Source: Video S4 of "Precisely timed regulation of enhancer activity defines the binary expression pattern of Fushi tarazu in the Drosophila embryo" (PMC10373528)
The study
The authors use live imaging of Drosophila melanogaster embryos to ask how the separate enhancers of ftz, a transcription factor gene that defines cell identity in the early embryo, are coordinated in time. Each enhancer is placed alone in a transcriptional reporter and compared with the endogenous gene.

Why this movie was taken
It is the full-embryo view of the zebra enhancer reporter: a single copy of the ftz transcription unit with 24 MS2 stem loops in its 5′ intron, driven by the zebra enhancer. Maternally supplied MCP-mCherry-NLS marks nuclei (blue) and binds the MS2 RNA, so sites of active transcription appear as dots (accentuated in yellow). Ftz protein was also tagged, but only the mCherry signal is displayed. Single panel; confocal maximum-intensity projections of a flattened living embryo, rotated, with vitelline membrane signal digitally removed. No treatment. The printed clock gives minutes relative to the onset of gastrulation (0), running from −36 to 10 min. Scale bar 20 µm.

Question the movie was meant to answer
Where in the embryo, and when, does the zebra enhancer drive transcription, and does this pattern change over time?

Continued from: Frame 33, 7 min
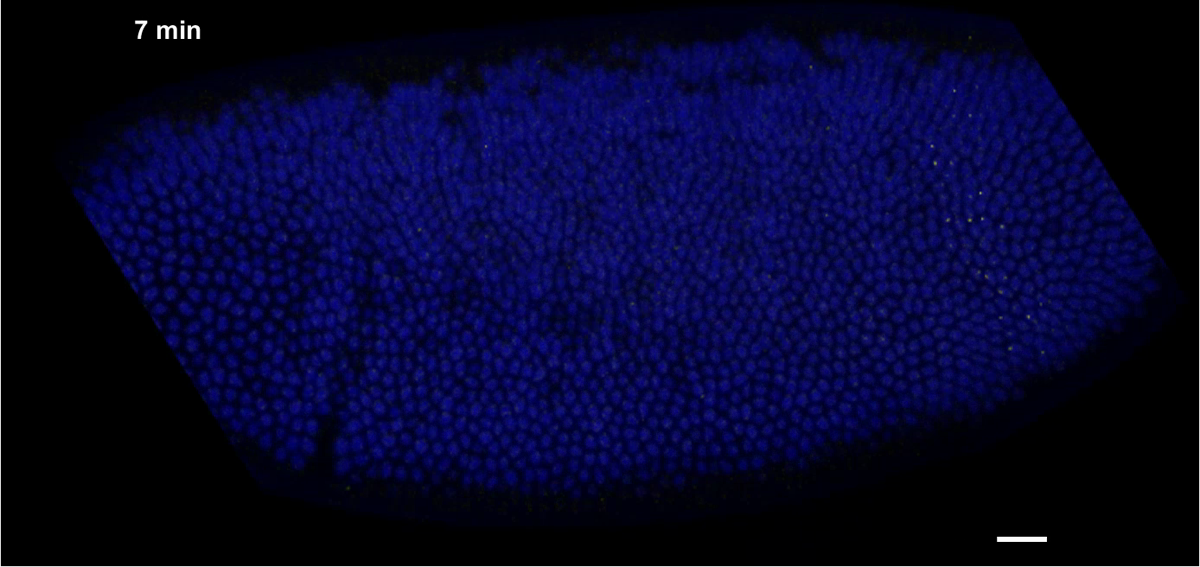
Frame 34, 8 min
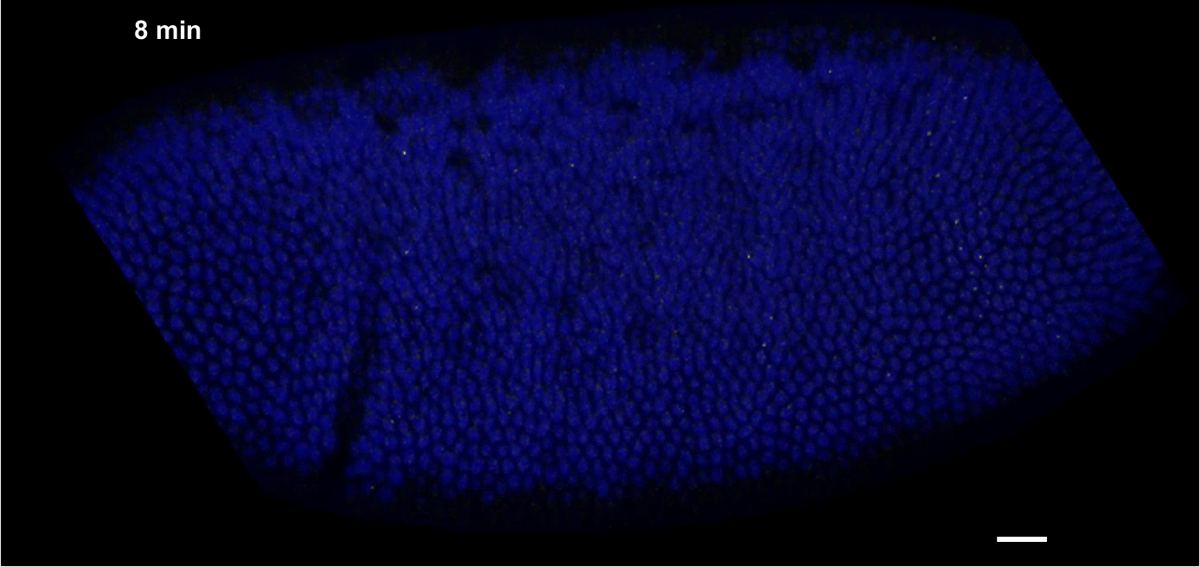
The epithelium is folding faster than zebra-driven transcription is changing. At the head-trunk boundary, the gapped track of 7 min has joined into a continuous groove reaching well up the flank. Nuclei turn aside along it, so this is now convincingly a cephalic furrow. The whole visible surface slides on toward the furrowed flank, fastest in the trunk (about 15 µm), somewhat less in the head and least near the posterior end (about 10 µm). A group of gaps between nuclei at the crowded flank travels with it by two to three nuclear widths. Because the head moves too, this is probably a body-wide flow toward an invagination out of view, or partly a roll of the embryo, rather than axis extension of the trunk alone. The crowding also makes nuclei harder to separate.

Zebra output stays weak. The posterior line persists, but firing now favours the crowded flank, while the opposite flank has nearly gone dark. The side-by-side sites at 7 min are fewer, supporting burst variation. Just behind the furrow, a few nuclei fire in a sparse line across the axis, where ftz stripe 1 normally lies; one minute cannot show lasting recovery.

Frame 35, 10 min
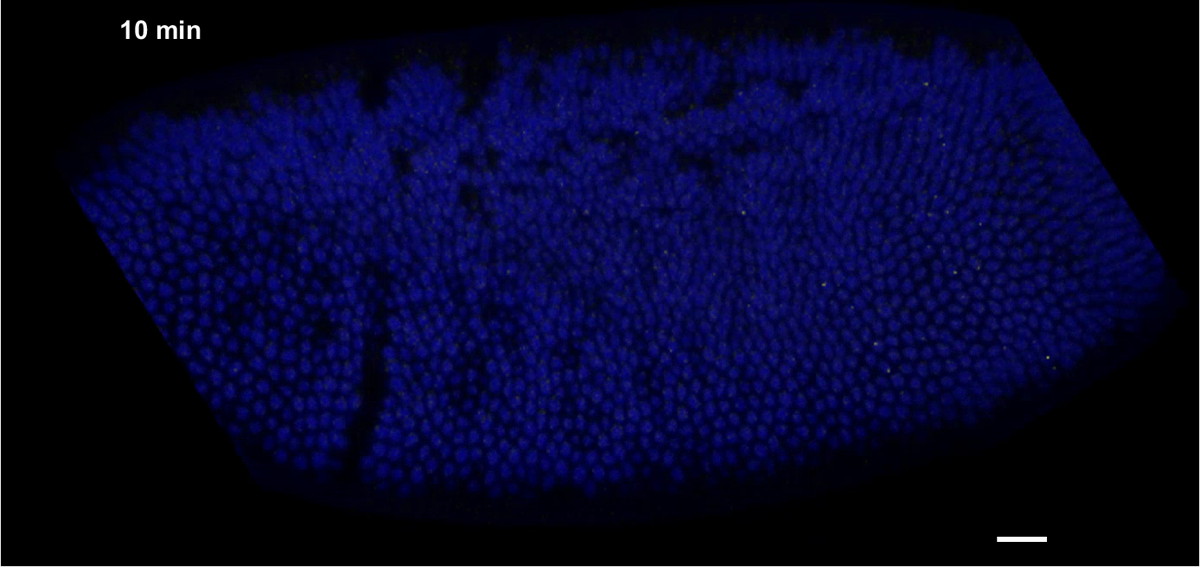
Zebra-driven transcription ends the movie weak and intermittent while the epithelium keeps folding. The sparse firing behind the cephalic furrow at 8 min is gone by 10 min, so it was a brief set of bursts rather than a recovering stripe 1. The posterior position still fires, but as a broken row with fewer sites, about ten or fewer. A few scattered mid-trunk nuclei also fire along an oblique path, perhaps an older permissive line sheared by tissue movement, though they are too few to be sure.

The furrow has widened and deepened as cells fold inward, and the nuclei just behind it are more loosely spaced. The gaps near the crowded flank have moved together another two or three nuclear widths toward mid-surface, with new ones opening behind them, so the sheet is still being carried in bulk, head included. Lost focus may hide some sites, but not the whole decline, which was well under way before the tissue moved: zebra acts broadly early, then only at restricted stripe positions that fade through gastrulation.

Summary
The zebra enhancer turns anterior-posterior position into a probability that each reporter locus fires a burst. MCP-mCherry on nascent MS2 RNA shows these bursts. At -36 min about a third of trunk and posterior nuclei fire, while the anterior is almost silent. By -28 min transcription is being lost mainly between stripe positions, and by -23 min it is confined to an anterior line, a fading second band, two mid-trunk bands and a broad posterior band, probably stripes 1, 2, 4, 5 and 7. Repression between stripes is the likely cause, but the repressor is not identified. The bands then fade from the front backward: the anterior line nearly disappears by -5 min, and the mid-trunk lines thin by 0 min. The posterior band fires at about 40-50 nuclei until -3 min, then falls, is most orderly at 5 min and is a broken row by 10 min.

Meanwhile the epithelium begins to deform around 0 min. From 2 min the whole visible surface slides toward one flank. A cleft at 5 min becomes a cephalic furrow by 8 min, confirming that the silent end is the head.

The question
The zebra enhancer drives transcription early across most of the trunk and posterior, then at stripe positions. The pattern clearly changes: broad at -36 min, banded by about -25 min, mainly a posterior band with two thin mid-trunk lines at -5 min, a thin posterior line at 5 min and scattered sites at 10 min. No single frame shows seven stripes. When sites from -23 to 0 min are pooled, however, firing concentrates at seven positions, strong at 4, 5 and 7, moderate at 1, weaker at 2 and barely above the gaps at 3 and 6. In the paper's companion movie, the autoregulatory enhancer does the reverse, rising into seven clear stripes around gastrulation. Zebra shows no such late rise.

For this embryo and visible surface, the movie answers where and when clearly up to gastrulation, and partly afterwards, when folding and crowded nuclei may hide weak sites. It begins with activity already on, so it misses the onset. It cannot identify the regulators.

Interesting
1. The posterior band keeps its number of firing nuclei for half an hour while total activity falls about fivefold. Zebra may receive more activation there; Caudal is known to drive it broadly over stripes 4-7 (PMC8527495), which would also fit strong stripes 4 and 5 but not weak stripe 6. I am confident of the bias, not its cause. Measure bursting per nucleus after mutating Caudal sites.

2. Bands narrow unevenly. Relative to the nuclei around them, the mid-trunk lines lose mainly posterior nuclei before gastrulation. The posterior band first loses its anterior side, until about -19 min, then its posterior side, so its centre moves forward by one to two nuclei between -16 and 5 min with little new firing ahead of it. Roughly another nucleus of its apparent shift is tissue moving forward. Endogenous ftz stripes also narrow from the posterior around gastrulation (PMC5633203). I am moderately sure. Track nuclei with a live repressor reporter and ask whether it enters from behind.

3. Mid-trunk lines fade and return at the same positions: only about 30% of lit nuclei are lit again one frame later, against about half in the posterior band. Repressor borders may hold position while activation is too weak for steady output. I am moderately sure, because sites are few and weak ones may be missed. Test with several embryos, single-nucleus tracking and added activator sites, to see whether these lines strengthen.

